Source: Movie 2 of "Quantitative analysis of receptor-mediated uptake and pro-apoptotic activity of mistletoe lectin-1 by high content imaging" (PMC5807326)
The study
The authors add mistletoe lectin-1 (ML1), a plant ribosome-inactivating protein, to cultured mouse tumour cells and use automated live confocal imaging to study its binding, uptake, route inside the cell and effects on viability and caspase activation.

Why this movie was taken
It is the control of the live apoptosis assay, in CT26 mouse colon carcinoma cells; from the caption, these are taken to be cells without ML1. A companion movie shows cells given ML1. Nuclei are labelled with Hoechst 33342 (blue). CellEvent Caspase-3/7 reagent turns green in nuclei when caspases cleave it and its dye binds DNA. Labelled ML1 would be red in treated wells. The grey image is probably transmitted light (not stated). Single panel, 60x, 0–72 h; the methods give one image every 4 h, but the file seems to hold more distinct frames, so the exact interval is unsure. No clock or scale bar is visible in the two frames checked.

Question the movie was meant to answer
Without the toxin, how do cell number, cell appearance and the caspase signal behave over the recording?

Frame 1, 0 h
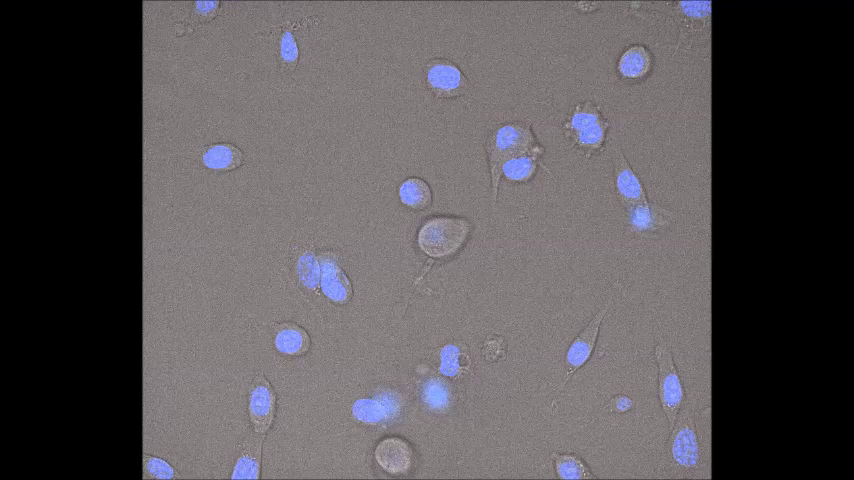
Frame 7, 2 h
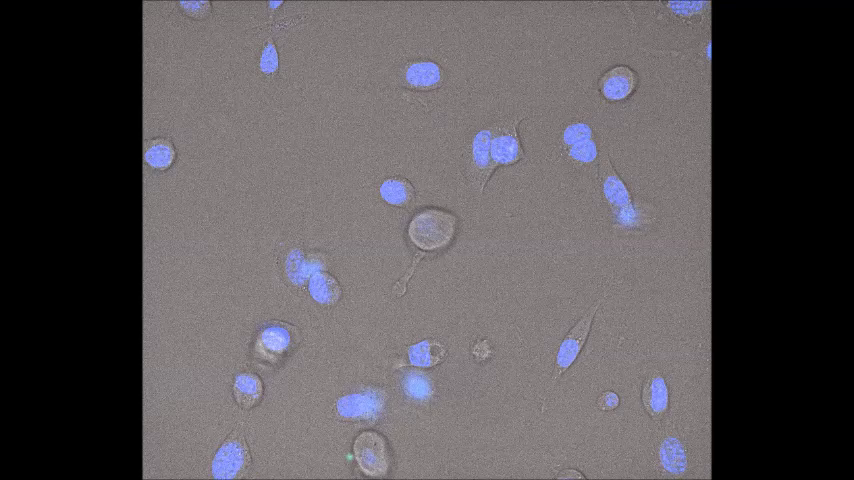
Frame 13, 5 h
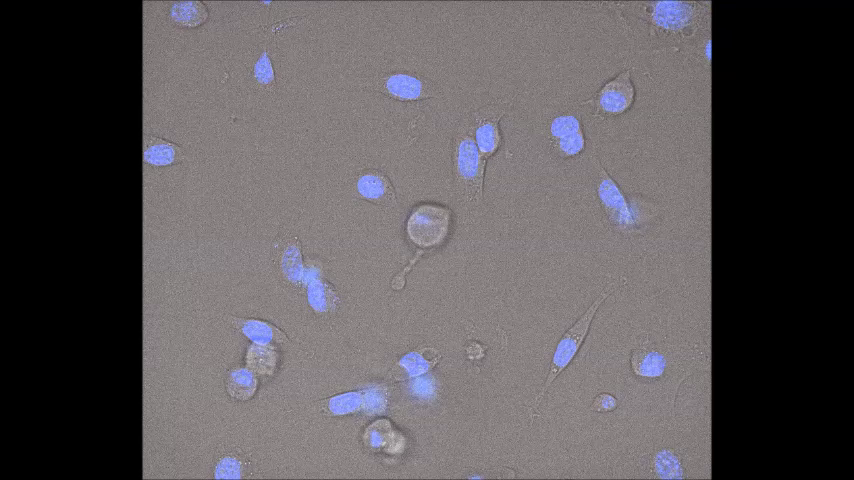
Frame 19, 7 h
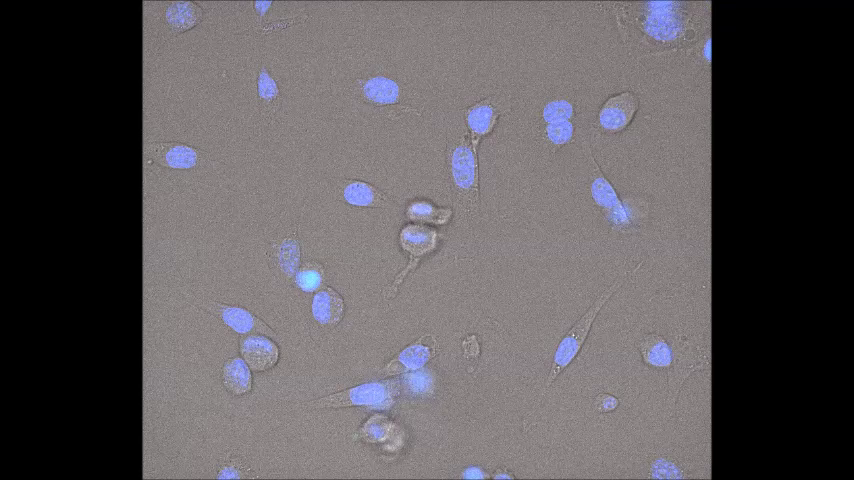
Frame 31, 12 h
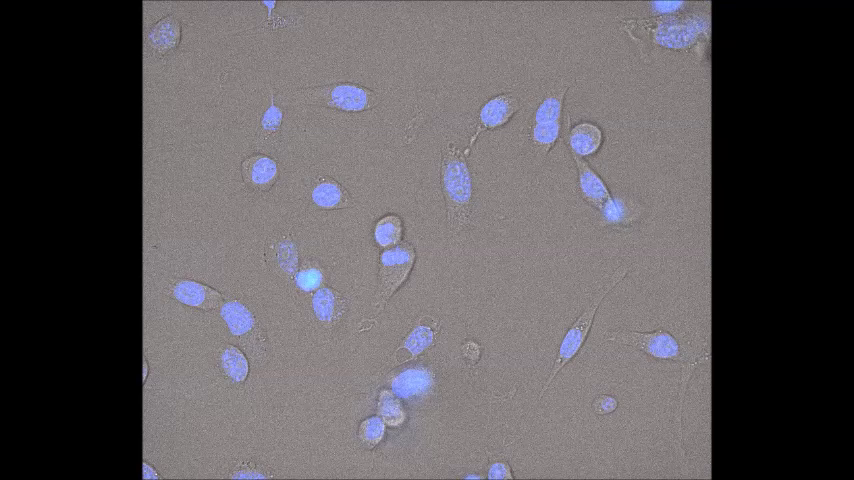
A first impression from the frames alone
A mitotic cell keeps a long process, one daughter inherits it, and that daughter spreads first. Seen: the rounded cell keeps a long process ending in a bulb through the pre-division images. At frame 19 two parallel chromatin bars are present and the process lies on the lower daughter only. By about frames 25-31 that daughter is spread and tapering along the process while its chromatin is still a sharp bar. The sister is still round although its chromatin looks rounder. Cell spreading and nuclear exit are therefore out of step between sisters. Established: mitotic rounding often leaves retraction fibres, and retained adhesions can guide respreading. Inference: unequal inheritance of an interphase protrusion may give one daughter a head start in adhesion and polarity. A later metaphase cell (frame 103) also keeps a short tail, so this may recur.

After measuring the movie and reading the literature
Daughter cell inheriting a long tail flattens first
In one division of a mouse colon-cancer cell that kept a long tail, the daughter that got the tail flattened roughly 30 minutes before its sister; whether the tail caused this could not be tested.

The tests that would establish cause could not be run: there is no z-stack, adhesion marker or cut process, and only one division with a process can be followed. The claim kept is descriptive: in 1 of 1 such division, the daughter that inherited the process spread first.

In the untreated CT26 movie, a large rounded cell keeps a process ending in a bulb before division. At f19 it is continuous with the lower daughter only. Rounding contrast is equal at f19 (15.8 each), then 9.4 against 14.8 at f25, 9.6 against 12.9 at f31, converging by f43. The order at f25-f37 holds at four disc sizes. Hand-outlined areas differ 2.7-fold at f25 and 1.5-fold at f43.

The clock supplied with the movie is wrong here. There are 32 distinct images, and the supplement gives 15 min spacing for the first eight and 3 h thereafter. The episode f1-f43 lasts about 105 min, and the lead about 30 min. Chromatin bars seen over two or three images are ordinary telophase.

The first reader thought the spread daughter's chromatin was behind its sister's. It stays bar-shaped, but its area is equal or larger: 179/169, 277/225, 373/322, then 482/495 px, lower/upper. The lead at f25-f31 varies from 11 to 61% with threshold, so neither a lag nor exact synchrony is shown.

Several results weaken the tether idea. The one process-free pair stays round until f37, but its sisters also differ up to 1.3-fold. Both daughters of the tailed cell move toward the process side, so no special polarity is shown. A small measuring disc already finds the lower cell less contrasted at f19. In favour, the division axis is parallel to the process and its tip stays within about 8 px from f7 to f19 after drift correction. A tilted division remains a live rival.

The source paper uses the movie only as an apoptosis control; Figs 7 and 8 and the supplement text show nothing on division. The nearest paper opened, PMC7614879, reports retraction-fibre guidance and Ras-driven asymmetric respreading that resolves; CT26 carries Kras G12D. PMC7619237 reports protrusions kept through mitosis. What is left as new is one visible pairing of inherited process and early spreading. No other movie gave a usable division. I rate it a new example of a known kind, of low interest.

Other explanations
1. Tilted division: lower daughter nearer the substrate, process a bystander. FOR: mother chromatin dim at f1-f13 (mean 33, 26, 45 vs 72-74 in daughters at f19), so plate tilt or focus differed; the upper sister stays bright-rimmed; tilt and asymmetric respreading are linked in PMC7614879. AGAINST: daughters' chromatin equally bright at f19. Not excluded without z. About 30%, can coexist with tethering.
2. Chance sister variation or unequal cytoplasm. FOR: n=1; process-free sisters differ up to 1.3-fold; lower outline larger at f19. AGAINST: 1.57-fold contrast and 2.7-fold area difference at f25. About 20%.
3. Lower nucleus really lags its sister. AGAINST: its area is equal or larger at f19-f31 at all thresholds. Under 5%.
4. Process belongs to another cell. AGAINST: free end, continuous with the daughter. Under 5%; z-stack missing.
5. Time artefact. Clock is wrong, order is unaffected.

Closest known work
Nearest, opened in passages: PMC7614879. In MCF10A, retraction fibres guide daughter respreading; Ras V12 severs fibres, tilts division and gives asymmetric respreading (area ratio >=2) in 37% of divisions, against about 2.5% in controls; it later resolves. Same: one sister respreads first, ratio above 2, resolving. Differs / left as new: a single thick process visibly inherited by the early spreader, in one CT26 cell; not found in the passages read.
PMC7619237 (opened, passages): isomorphic division keeps interphase protrusions through mitosis and gives unequal daughters, in endothelial and mesenchymal-like cells. Same: protrusion kept in mitosis. Differs: little rounding there; here the body rounds; respreading order not found in the passages read.
PMC4007559 (abstract only): CT26 is homozygous Kras G12D.
PMC7822038 and PMC10104879 (search openings only): radial glia process; mitotic integrin adhesion.

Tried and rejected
Rejected: the lower nucleus lagging its sister (area equal or larger at f19-f31); also rejected, my own earlier wording that the nuclei match at every image, since the lower leads at f25-f31. Rejected: 0-16 h time scale. Rejected: special migration of the tailed daughter, since both move toward the process side. Drift: small Hoechst object lost after f1; debris template scores 0.48-0.73 to f55, so matched nuclei used. Could not be run: z position, adhesion, process cutting, replication. Movies 1, 3 and 4 gave no usable division.

